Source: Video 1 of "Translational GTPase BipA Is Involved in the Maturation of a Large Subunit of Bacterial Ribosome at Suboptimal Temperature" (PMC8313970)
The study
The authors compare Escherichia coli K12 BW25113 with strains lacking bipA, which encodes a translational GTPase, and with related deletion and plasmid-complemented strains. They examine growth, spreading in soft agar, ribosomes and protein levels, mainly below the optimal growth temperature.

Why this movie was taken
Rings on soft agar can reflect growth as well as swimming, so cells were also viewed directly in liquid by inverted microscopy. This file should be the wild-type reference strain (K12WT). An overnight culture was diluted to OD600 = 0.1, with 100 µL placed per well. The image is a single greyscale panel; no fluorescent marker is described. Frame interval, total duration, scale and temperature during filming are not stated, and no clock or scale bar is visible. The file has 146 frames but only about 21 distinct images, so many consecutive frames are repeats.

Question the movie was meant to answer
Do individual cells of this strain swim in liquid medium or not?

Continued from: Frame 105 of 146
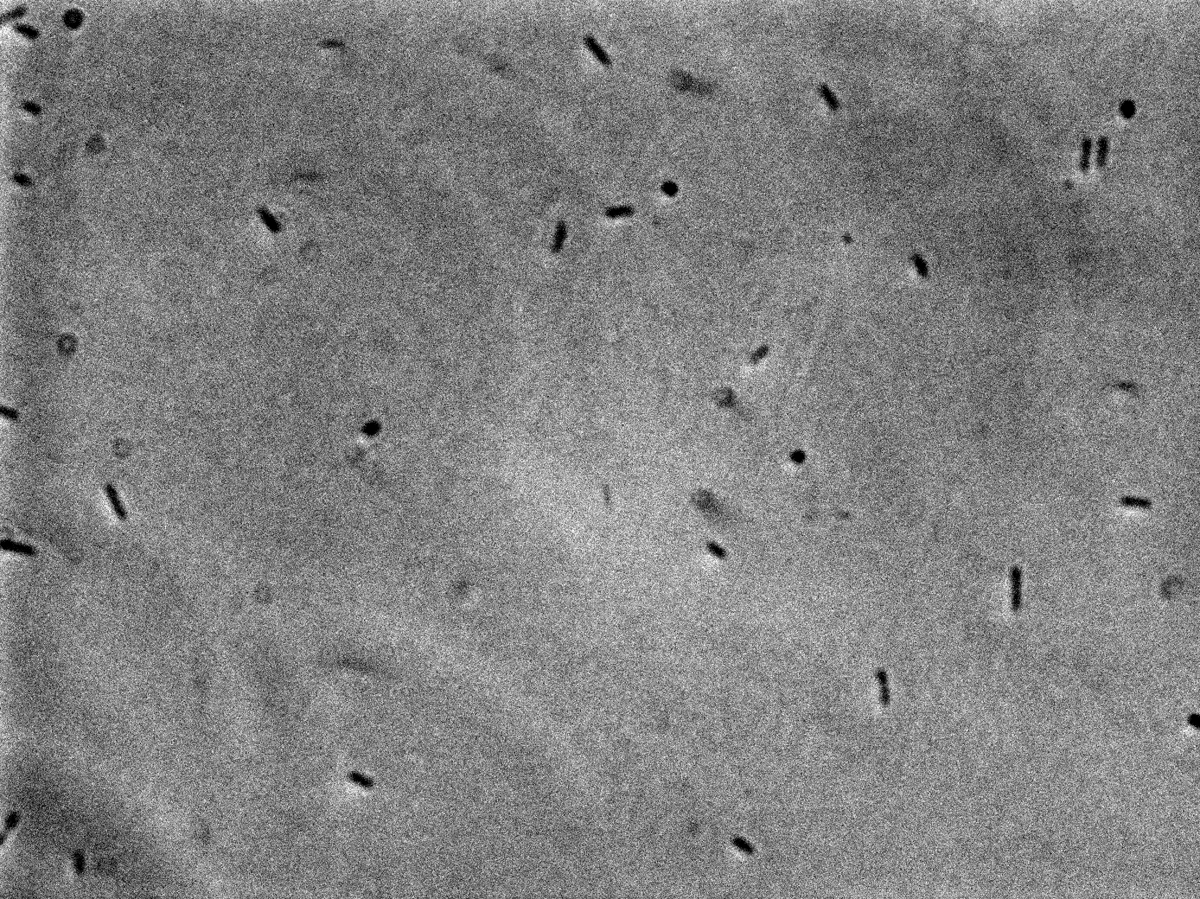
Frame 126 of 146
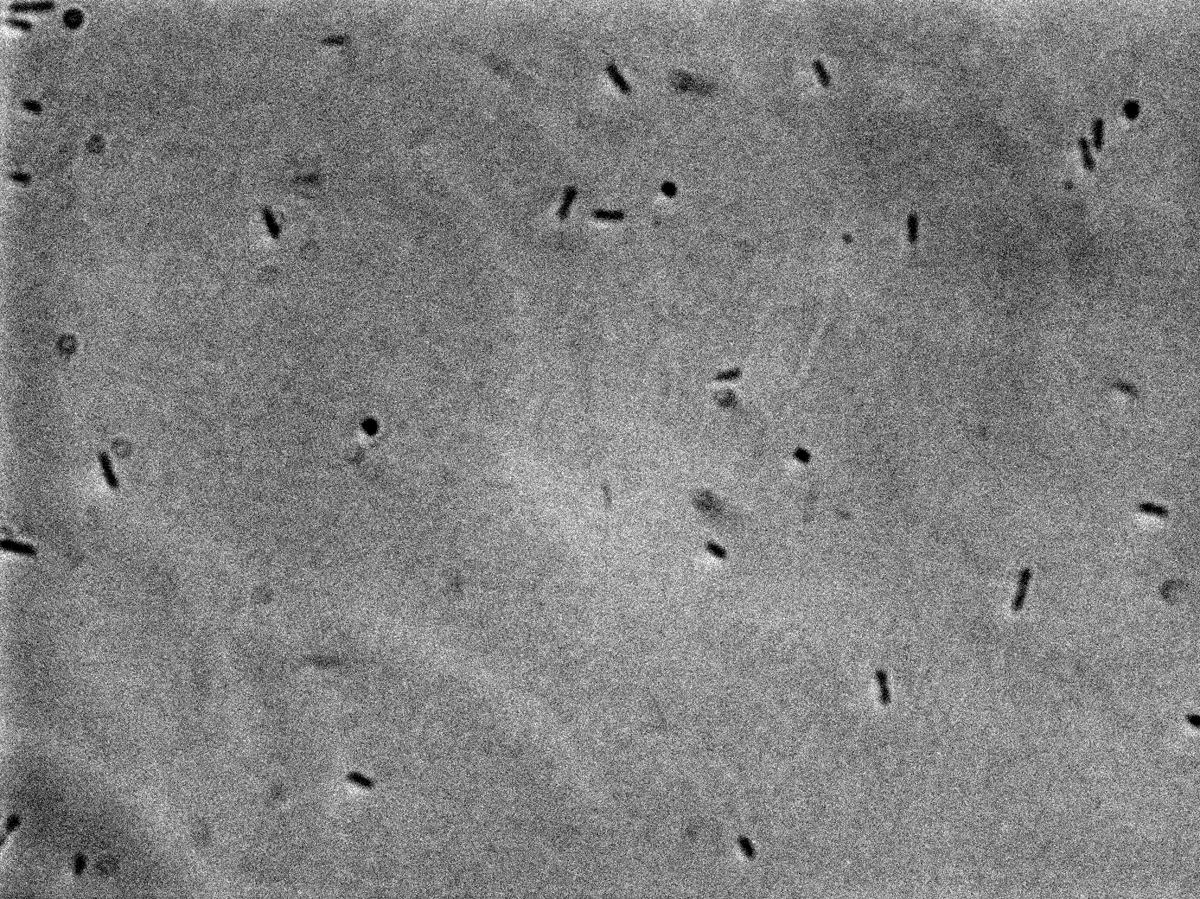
The free cells are still in a run: each step matches the last, with no tumble, so their flagellar bundles probably stay intact. The central and uppermost rods and the one climbing at far left each cover about a body length, while the far-right rod manages about half that, so thrust or drag differs among swimmers. The long rod that had been heading left swims out of the field, and the newcomer at the upper-left corner moves further in. A blurred cell at another depth also glides steadily left, so movement is not confined to the focal plane.

In the upper-right pair, one rod slides ahead of its neighbour, confirming that their alignment was a passing encounter. The rod beside the disc swings up sharply, then flattens while creeping left. If movers swim at the tens of µm per second typical of *E. coli*, successive images are only tens of milliseconds apart; such swings would then be too large for thermal rotation and point to motor-driven wobble. That timing is a guess.

The disc and several rods only tilt or stay put.

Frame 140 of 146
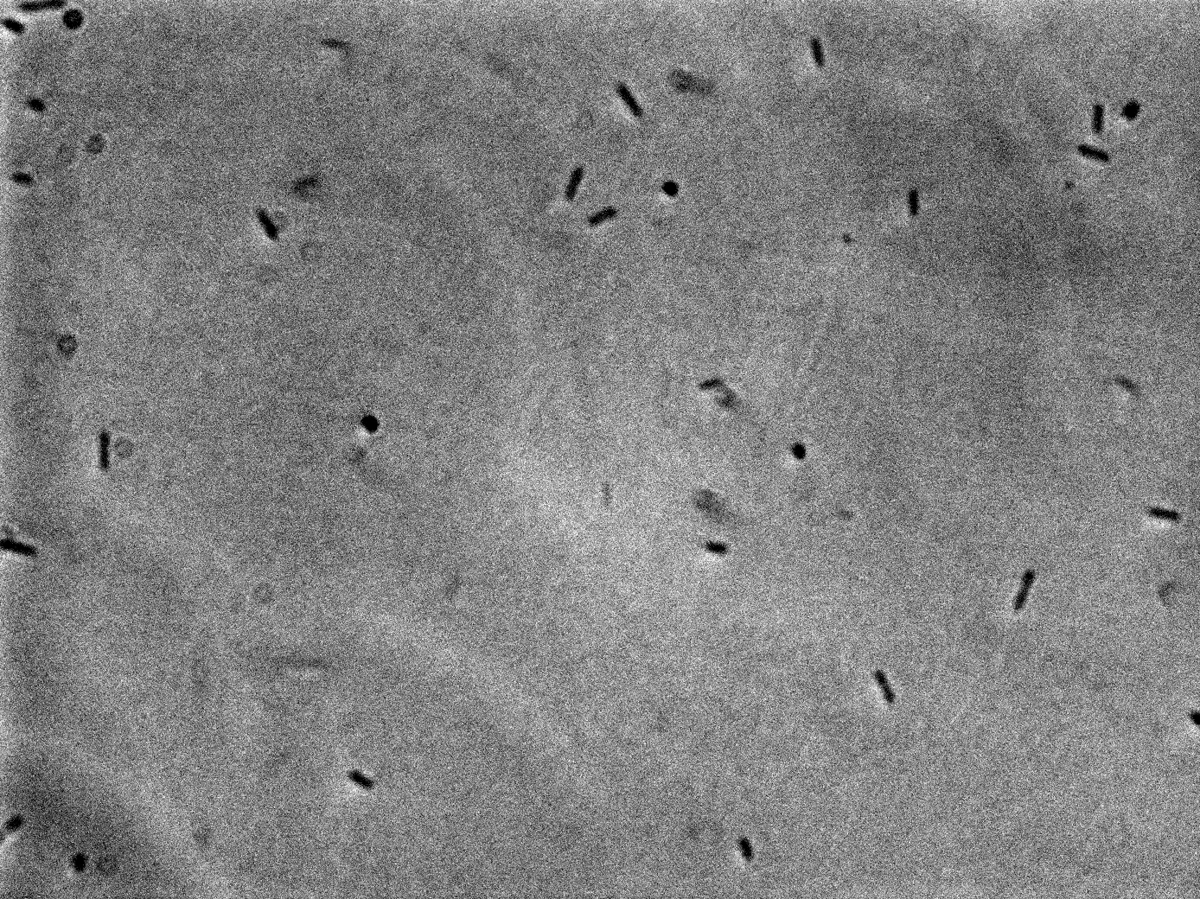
The free cells are still swimming: several rods climb, the uppermost continues down-right, the far-right one goes right, and a fainter one slides down-left, mostly in even steps. Most cover half to four-fifths of a body length with no tumble or reversal, so their flagellar bundles probably remain intact.

Two swimmers rock and return while holding course. The far-right rod steepens, then flattens, and the rod climbing next to the cell beside the disc straightens, then leans again. A counter-rotating body driven by an off-axis bundle would do this, though thermal rocking is not excluded at this sampling.

In the upper-right pair, the leading rod swims on while the one left behind swings through more than 45° with its upper-left end almost fixed. That cell is probably held near one pole and turned by its motors, by diffusion, or by its neighbour's flow; it is not a swimmer's tumble.

Other rods stay put, so some cells clearly swim, but not all.

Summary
*E. coli* swims when membrane motors, driven by proton flow, turn flagella that bundle and push the cell along its axis. From frame 1 the suspension held scattered rods that looked alike, and only their movement separated them. By frame 14 about ten cells had begun steady lengthwise steps on different headings, and they kept them to the end or until they left the field. Brownian motion would reverse, and a current would carry neighbours the same way. By frame 140 the central rod had travelled about seven body lengths and the rod right of centre about nine. One swimmer in the upper-right pair began as a blur at another depth (frames 1–28), came into focus by frame 70 and passed its neighbour by frame 140. Most runs were unbroken, so bundles probably stayed intact, although flagella are invisible here. The exception was the rod right of centre, which swung across its path, stood on end and ran on faster between frames 28 and 56, perhaps a tumble. Other rods stayed put or pivoted, probably held by the surface.

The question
Yes, individual cells swim in liquid. The movie answers this clearly for some cells: about a dozen advance roughly along their own axes on different headings while neighbours stay still. Frames 1–28 already show the steady steps; frames 70, 105 and 140 make the long paths plain.

It answers only partly for the population. Non-travelling cells may be stuck, or may have idle or missing flagella. Without a time base or scale, I cannot give speeds or judge whether swimming is normal. That this is the wild type rests on file order. The sister films, matched to strains the same way, also contain about nine to eleven directed movers each, including the one that should be Δ*bipA*, with overlapping step sizes; a difference in whether cells can swim is therefore not evident, and one field per strain cannot settle frequency or speed. Growth cannot explain this movement.

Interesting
1. Most long paths bend clockwise on screen: about 90° for the uppermost rod and 25–45° for the central, upper-right, far-left climbing and short down-left swimmers. The blurred glider and the swimmer arriving from another depth run nearly straight. In other work, *E. coli* near a solid wall circles clockwise seen from the liquid side [PMC13078776] and counterclockwise at an air surface [PMC5822344]. An inverted view from below would reverse these unless the image is mirrored, and the sister films bend both ways, so I am only moderately confident that a wall is responsible. Tracking at known heights, with the mirroring established, would test it.

2. The long rod right of centre sweeps about 70° one way between frames 1 and 140 while its lower pole stays nearly fixed. It may be tethered, turned by a weak or heavily loaded motor, or by neighbours' flow. The pole hold looks likely; the cause is uncertain. Longer, faster filming with and without a proton uncoupler would help.

3. Several swimmers rock by 10–20° from image to image, far more than fixed rods appear to, yet keep a smooth path, and a swing one way tends to be followed by one back. That favours wobble from an off-axis bundle over thermal rotation. Filming fast enough to resolve body rotation would test it.

4. Swimmers and non-travellers coexist. This could mean uneven flagellar expression or simply adhesion; I cannot tell which. Flagellar staining, a *fliC* reporter and a non-stick well would separate these.

